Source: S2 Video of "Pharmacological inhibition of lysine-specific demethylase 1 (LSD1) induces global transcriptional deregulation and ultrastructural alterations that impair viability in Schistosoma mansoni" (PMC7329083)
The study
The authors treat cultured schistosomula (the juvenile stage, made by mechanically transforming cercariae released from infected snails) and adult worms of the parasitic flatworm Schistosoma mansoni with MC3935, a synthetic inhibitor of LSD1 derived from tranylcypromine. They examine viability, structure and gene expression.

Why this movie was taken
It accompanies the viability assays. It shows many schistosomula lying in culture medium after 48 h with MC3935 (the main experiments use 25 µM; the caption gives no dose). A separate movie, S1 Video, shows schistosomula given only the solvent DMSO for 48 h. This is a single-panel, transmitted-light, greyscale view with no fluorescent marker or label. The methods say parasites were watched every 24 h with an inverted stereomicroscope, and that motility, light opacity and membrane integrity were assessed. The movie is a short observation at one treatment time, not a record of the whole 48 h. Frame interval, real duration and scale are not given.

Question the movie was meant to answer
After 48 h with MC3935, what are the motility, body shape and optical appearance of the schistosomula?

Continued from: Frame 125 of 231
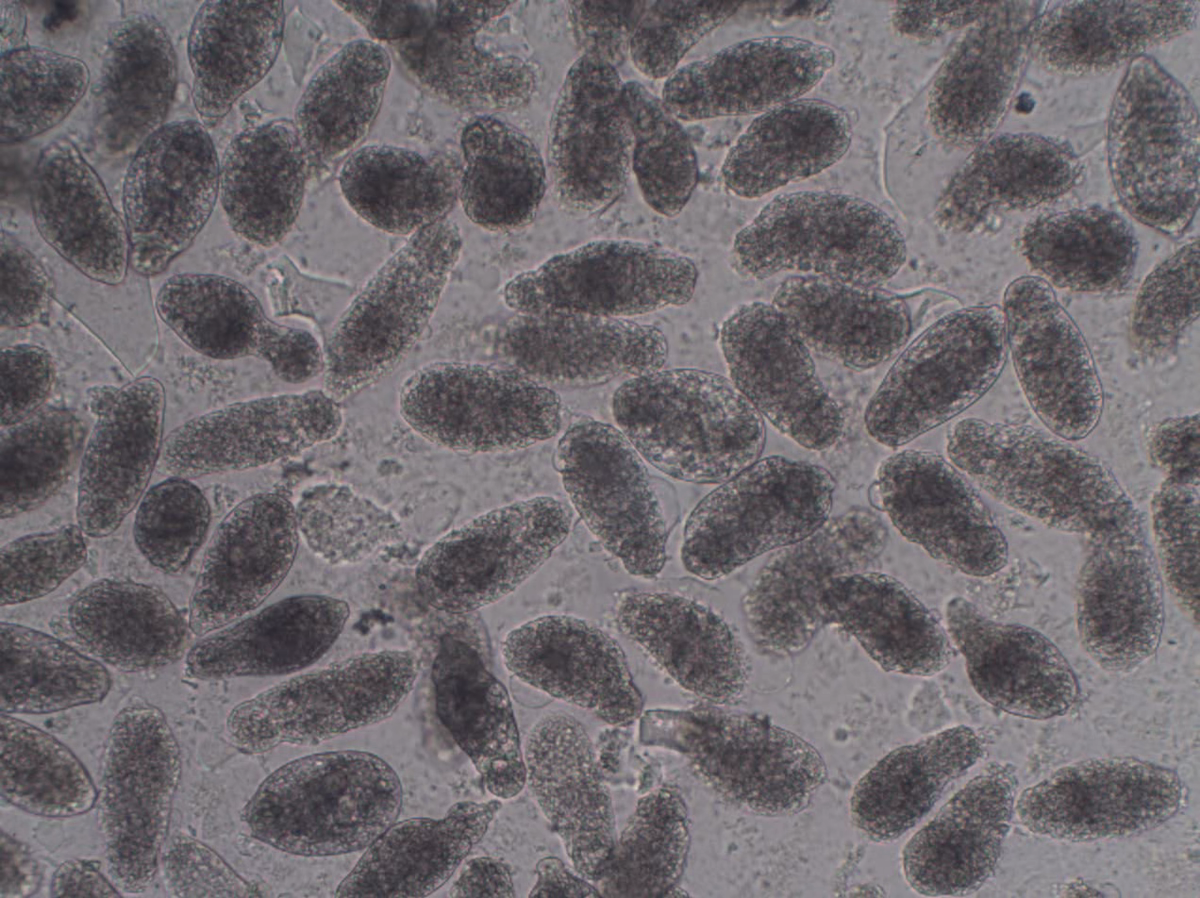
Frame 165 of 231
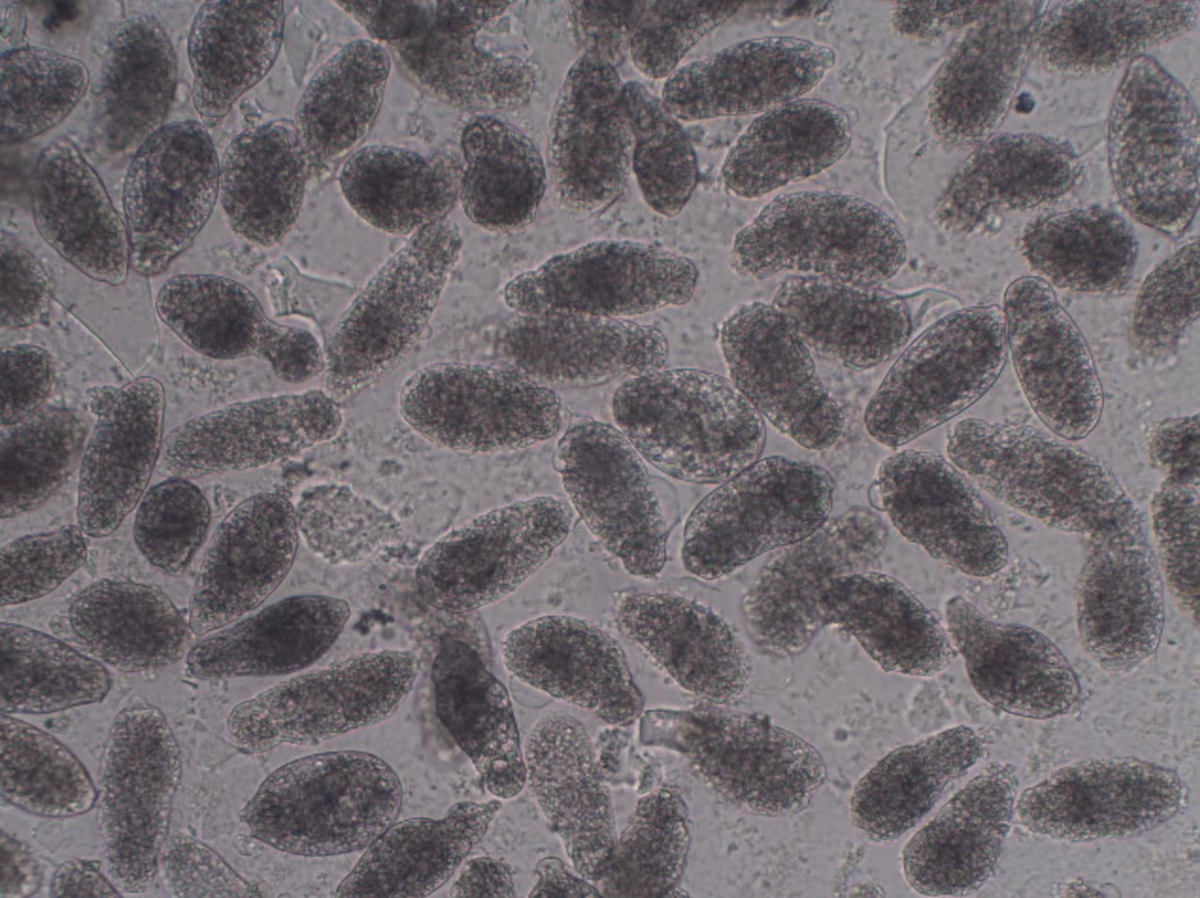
The tapered schistosomulum slowly continues to extend its narrow end, so its body wall probably still works, but it makes no quick retraction in this interval. Over the first half the tip creeps forward by about 1% of the body length while the neck gradually narrows; in the second half the neck eases a little and the tip stops advancing. The finger ends slightly longer and slimmer than it began. Circular muscle tightening gently around the neck and then letting go a little would produce this slow stretch and pause, although passive recovery from the last retraction could account for part of it. The rear margin hardly shifts, so the movement remains local and does not carry the worm anywhere.

The other schistosomula show no clear change of outline, the neighbour's blister is unchanged, and the smooth-edged worm that twitched earlier keeps its pointed end extended. That fits severe, widespread loss of motility after MC3935, with a few worms probably still alive.

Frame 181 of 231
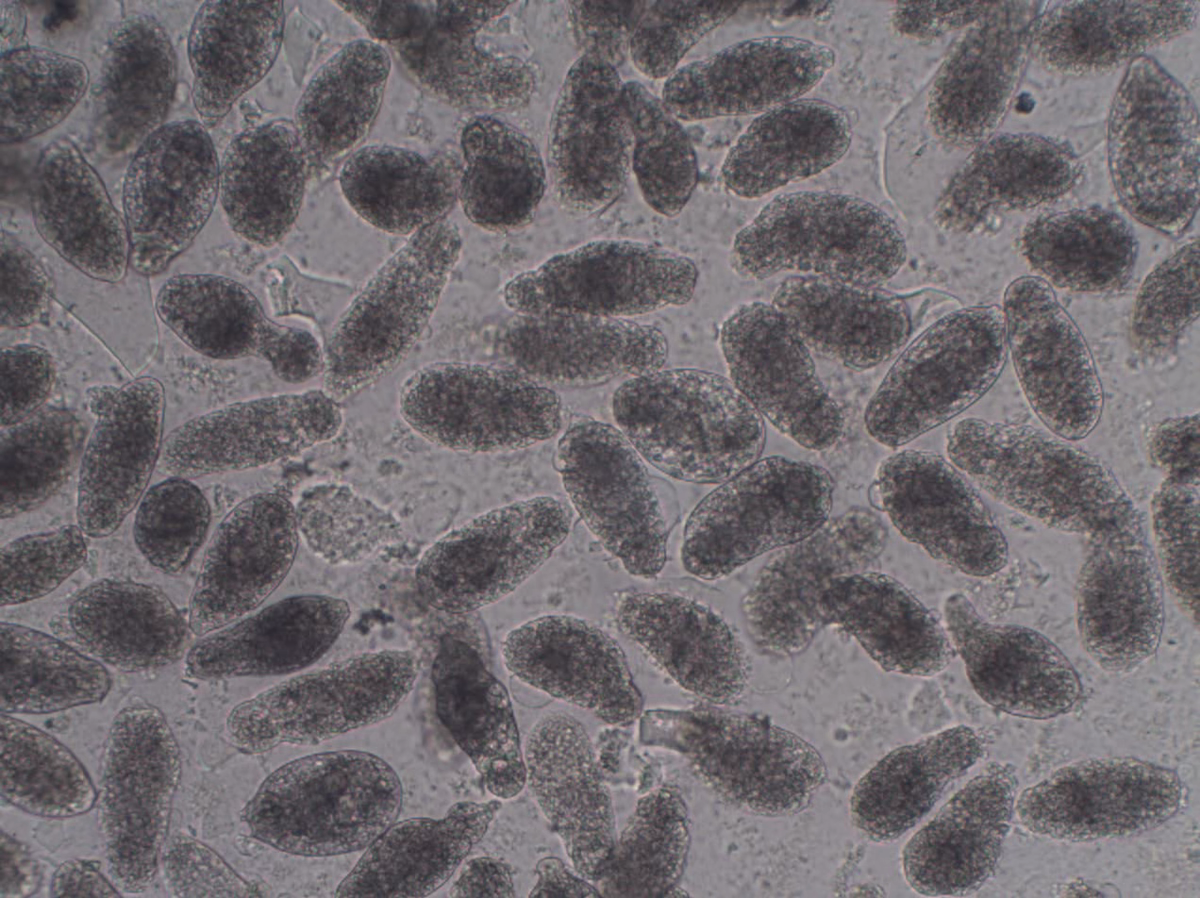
The tapered schistosomulum draws its neck in again, so its body wall still seems able to contract. The broad-based finger of the last view has become slimmer, its rounded tip reaches about 1% of the body length farther, and a distinct shoulder has returned where the neck meets the body. Most of this narrowing appears late in the interval. Circular muscle tightening around the neck would squeeze the soft parenchyma both into the tip, lengthening it, and back into the body, rounding the shoulder. The same squeeze came just before the last quick retraction, so the shape change repeats as well as reverses, and passive slackening or one-way collapse explains that poorly. The movement still stays mostly at one end and does not carry the worm anywhere.

The smooth-edged worm that twitched earlier does so again and more clearly: early in the interval its pointed end is drawn in within a few frames by about 2% of its length and becomes blunter, then partly recovers, while the neighbour it touches stays still. Brief local contraction of its body wall is the likely cause. The blistered neighbour and the ragged worms show no clear movement or further damage, so residual motility is rare but not limited to one worm.

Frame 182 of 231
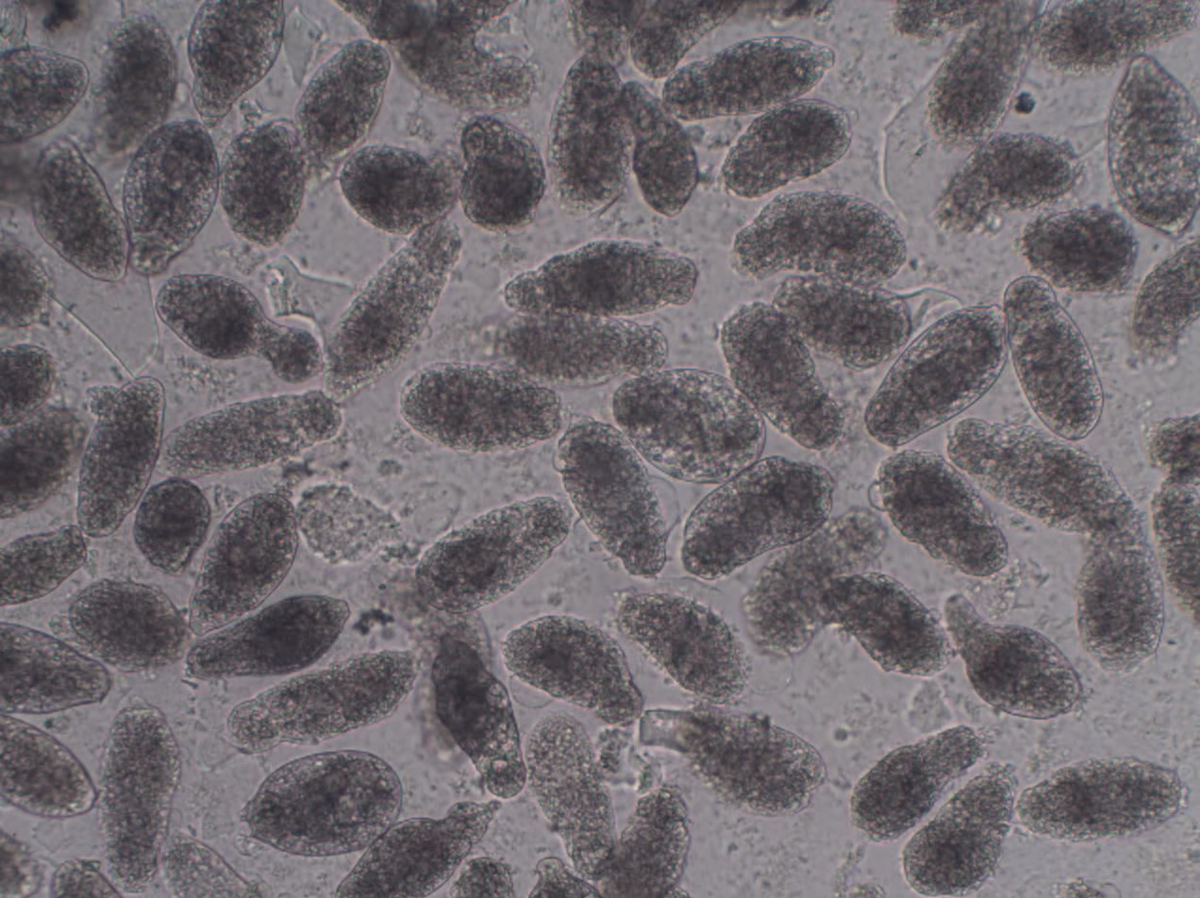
The tapered schistosomulum holds its drawn-in neck: the slim finger, the shoulder behind it and the dark contents packed at its base all match the previous view. Only one frame separates the two, so this shows that the worm is not twitching quickly at this moment, and does not mean that its muscle has stopped. A held neck fits circular muscle that stays tense for a while between slow changes, which would keep the soft parenchyma pressed back into the body, but a pause between contractions would look the same.

The other schistosomula are also unchanged, including the blistered neighbour and the ragged worms. This interval adds no evidence on whether they are paralysed or dead.

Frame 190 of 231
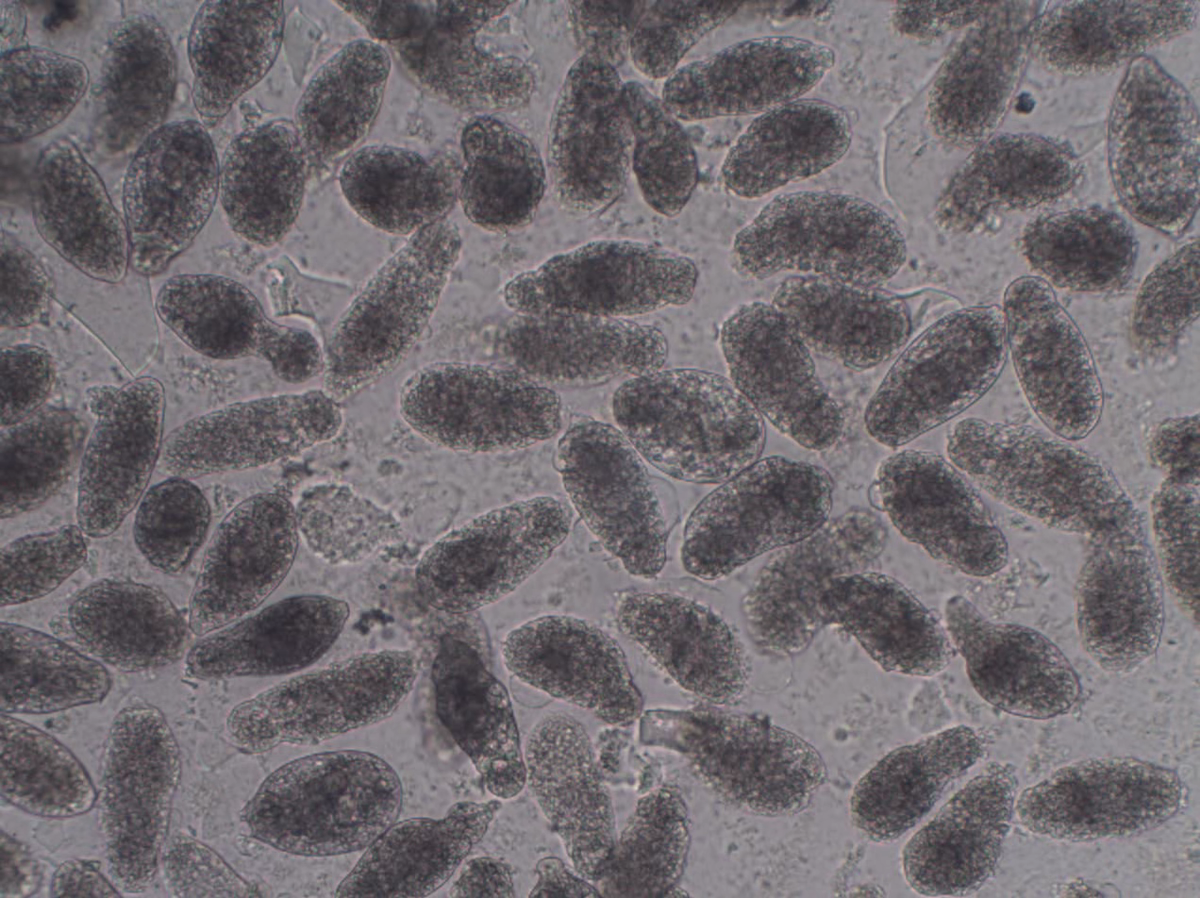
The tapered schistosomulum begins to relax the neck it had just drawn in. The slim finger widens toward its base, the notch at the shoulder becomes shallower, and the rounded tip pulls back very slightly, while the rear of the body keeps its outline. The widening builds gradually over these few frames. Circular muscle easing its grip on the neck would let the soft parenchyma flow forward into it, and slight shortening of longitudinal muscle could draw the tip back.

This partly reverses the last narrowing and moves the worm toward its earlier cone shape. A repeated squeeze and release is hard to explain by steady tissue collapse, so the worm is probably alive, though a small roll could add to the change. The movement remains confined to one end, without a wave passing along the body.

The other schistosomula, including the blistered neighbour, show no clear movement or new damage.

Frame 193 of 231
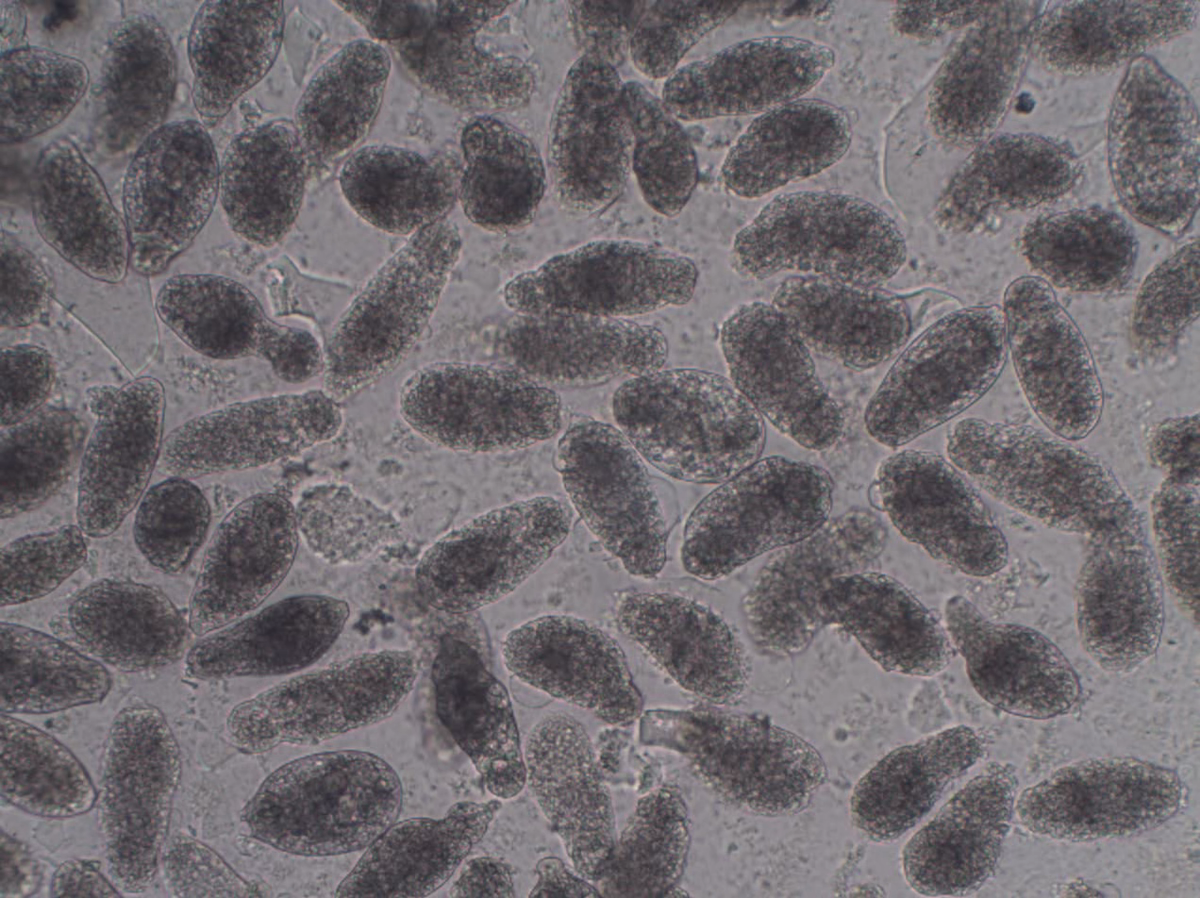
The tapered schistosomulum has nearly stopped changing shape. Its neck stays partly relaxed, with the tip against its neighbour and the dark contents still packed behind the shoulder. Any further smoothing where the neck meets the body is too slight to separate from variation between neighbouring frames. The release of the neck seen just before has therefore slowed or paused rather than run straight on into the broad cone. Circular muscle holding a middle level of tension could balance the pressure of the soft parenchyma here, but muscle that has gone slack for the moment would look the same. Over only three frames, this stillness does not weaken the evidence from the earlier squeeze and release that this worm is probably alive.

The other schistosomula do not move, and neither the neighbour's blister nor the ragged margins visibly change, so this interval adds nothing about which of them are alive.

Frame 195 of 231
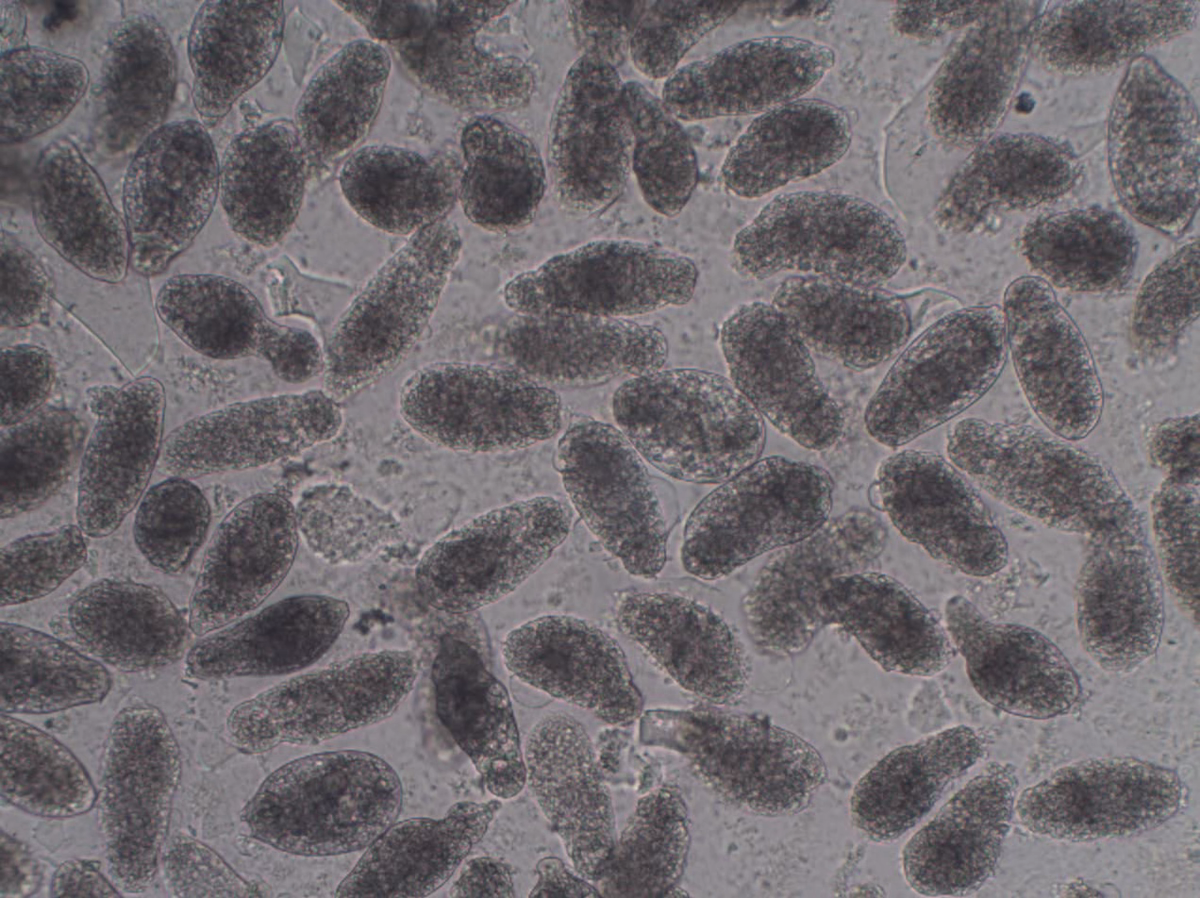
No schistosomulum visibly changes shape over these two frames. The tapered worm keeps its half-relaxed neck, with the tip against its neighbour and the dark contents behind the shoulder, so the pause after its last release continues. Muscle holding steady tension and muscle gone slack would look alike over so short a time.

The worm pinched into two unequal lobes also holds its narrow waist. In a healthy worm, a ring of contracted circular muscle usually travels along the body and pushes the soft parenchyma ahead of it. Here the constriction neither moves nor opens, which could mean a sustained local contraction or a deformity fixed by failing tissue. Its mostly smooth margin suggests that the tegument still encloses both lobes, but does not show that the worm is alive. The pale, granular remnant nearby loses no visible material, so its breakdown probably happened earlier.

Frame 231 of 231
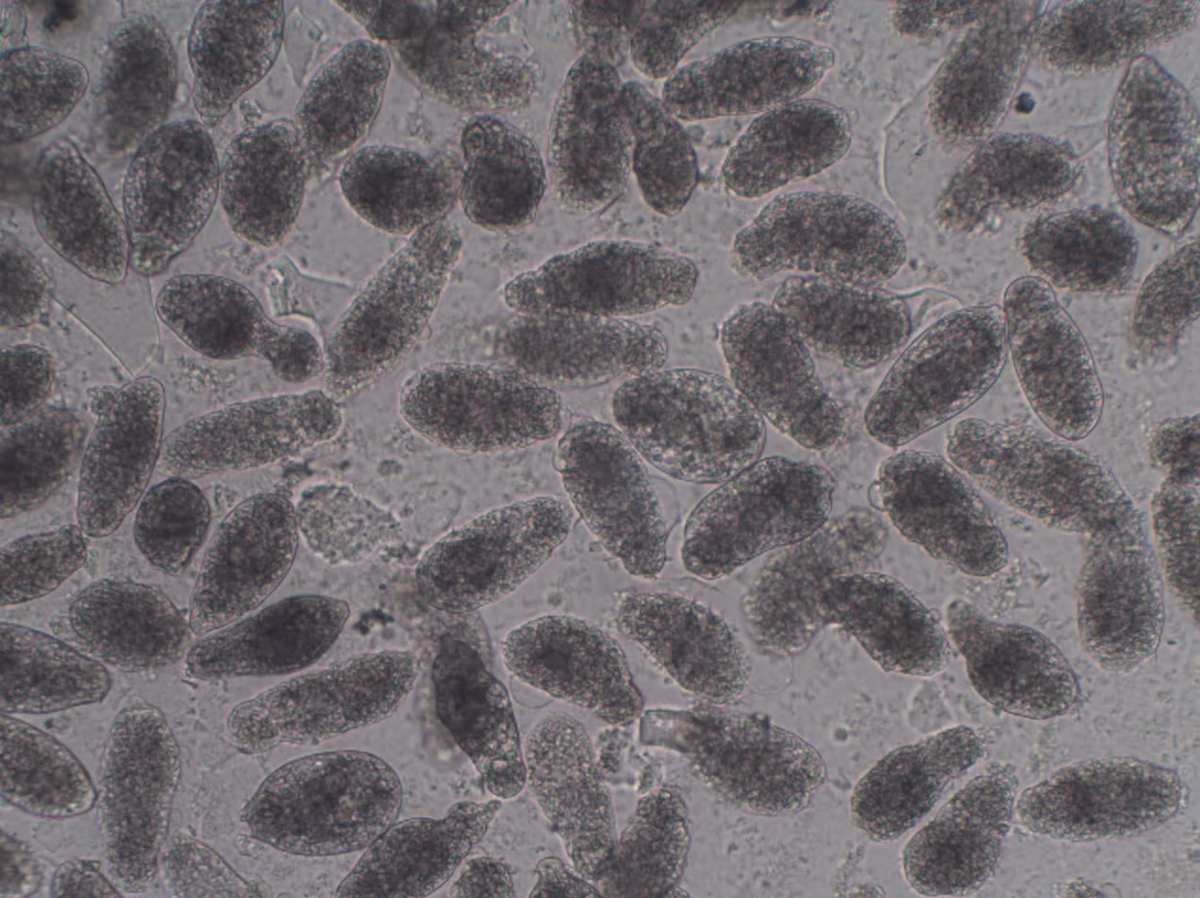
The tapered schistosomulum completes a third cycle, so its body wall probably still works at the end of the movie. After the pause its neck narrows again over about a dozen frames and the finger reaches its farthest point. The tip is then pulled back by about 5% of the body length within about five frames, leaving a short, blunt end on a thick neck, and it has crept part of the way out again by the last frame. As in the earlier cycles, circular muscle probably squeezes the neck longer and longitudinal muscle then shortens it quickly. Passive collapse does not produce such repeated reversals.

The smooth-edged worm twitches once more, drawing in its pointed end soon after the pause and easing it out again well before the end. The other schistosomula, including the two-lobed worm and the blistered neighbour, keep their shapes. Across this short observation, the treated group shows granular, unevenly damaged bodies and almost no motility, with local movement in only a few worms. That fits severe harm after MC3935, but stillness alone cannot show how many worms are dead or that LSD1 inhibition is the direct cause.

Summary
Schistosomula move by setting circular against longitudinal muscle around a soft, fluid-rich parenchyma, inside a continuous syncytial tegument. MC3935 blocks LSD1, which would be expected to harm tissue through altered transcription over hours to days. After 48 h, nearly all worms are short, granular and motionless throughout the movie, with damage ranging from smooth outlines to ragged margins and a collapsed remnant.

One tapered worm still works its narrow end in cycles. It pulls its tip back by about 4-6% of its body length within about five frames, near frames 50, 100 and 211, and the neck thickens each time. It then creeps out again over tens of frames. Before the second and third retractions the neck narrows (about frames 88-100 and 201-209). A similar narrowing near frame 181 eases without a quick retraction. These repeated reversals favour working muscle over passive collapse. A second, smooth-edged worm draws in its pointed end by about 1-2% of its length near frames 79, 168 and 199, and recovers each time. A third, touching the swollen worm, changes opacity at one end with almost no change in outline. The blistered neighbour and the background stay fixed, which rules out whole-field drift.

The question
Motility is almost absent: at least two worms make small, local movements without travelling, and the rest show no clear change of outline. In the companion DMSO movie almost every worm bends, lengthens or shortens, often within a few frames. Body shape here is mostly stout and oval, with some pinched, tapered, ragged or blistered worms, all visible from frame 1; most DMSO worms are longer and more slender. Optically, most treated bodies are dark and coarsely granular with their organs hidden, and one has clear, vacuole-like spaces; DMSO worms are more translucent, with internal structures visible.

The movie answers clearly what the worms look like and how little they move during this view. With the DMSO movie, it supports loss of motility and damage associated with the treatment. It has no earlier time point, and neither dose nor real duration is given. It cannot count dead worms or show that LSD1 inhibition is the cause.

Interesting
The moving worm extends slowly and retracts quickly. Each retraction runs through several successive frames, so skipped frames do not explain it. Elongation by circular muscle and shortening by longitudinal muscle is the accepted mechanism in these larvae (PMC3894222), so a slow squeeze followed by a fast longitudinal pull fits. I am confident of the pattern, less of the muscles. Timed recordings of treated and DMSO worms, with muscle or serotonin stimulation, would test it.

Movement stays mainly at one end in both twitching worms. In other work, schistosomula lacking a serotonin receptor became round and only twitched at head and tail, with no apparent loss of viability (PMC3894222). Round, nearly still worms here may therefore include live ones with failing neuromuscular control, although their granular bodies also suggest tissue damage. Phalloidin and neuronal staining after filming, with a membrane-impermeant death dye, could separate these.

One swollen worm has rounded clear spaces under a continuous outline. Its interior may degenerate before its tegument fails, although lipid droplets or normal contents could look similar; confidence is low. Electron microscopy and lipid dyes, sampled from 6 to 48 h, would show the order of damage.

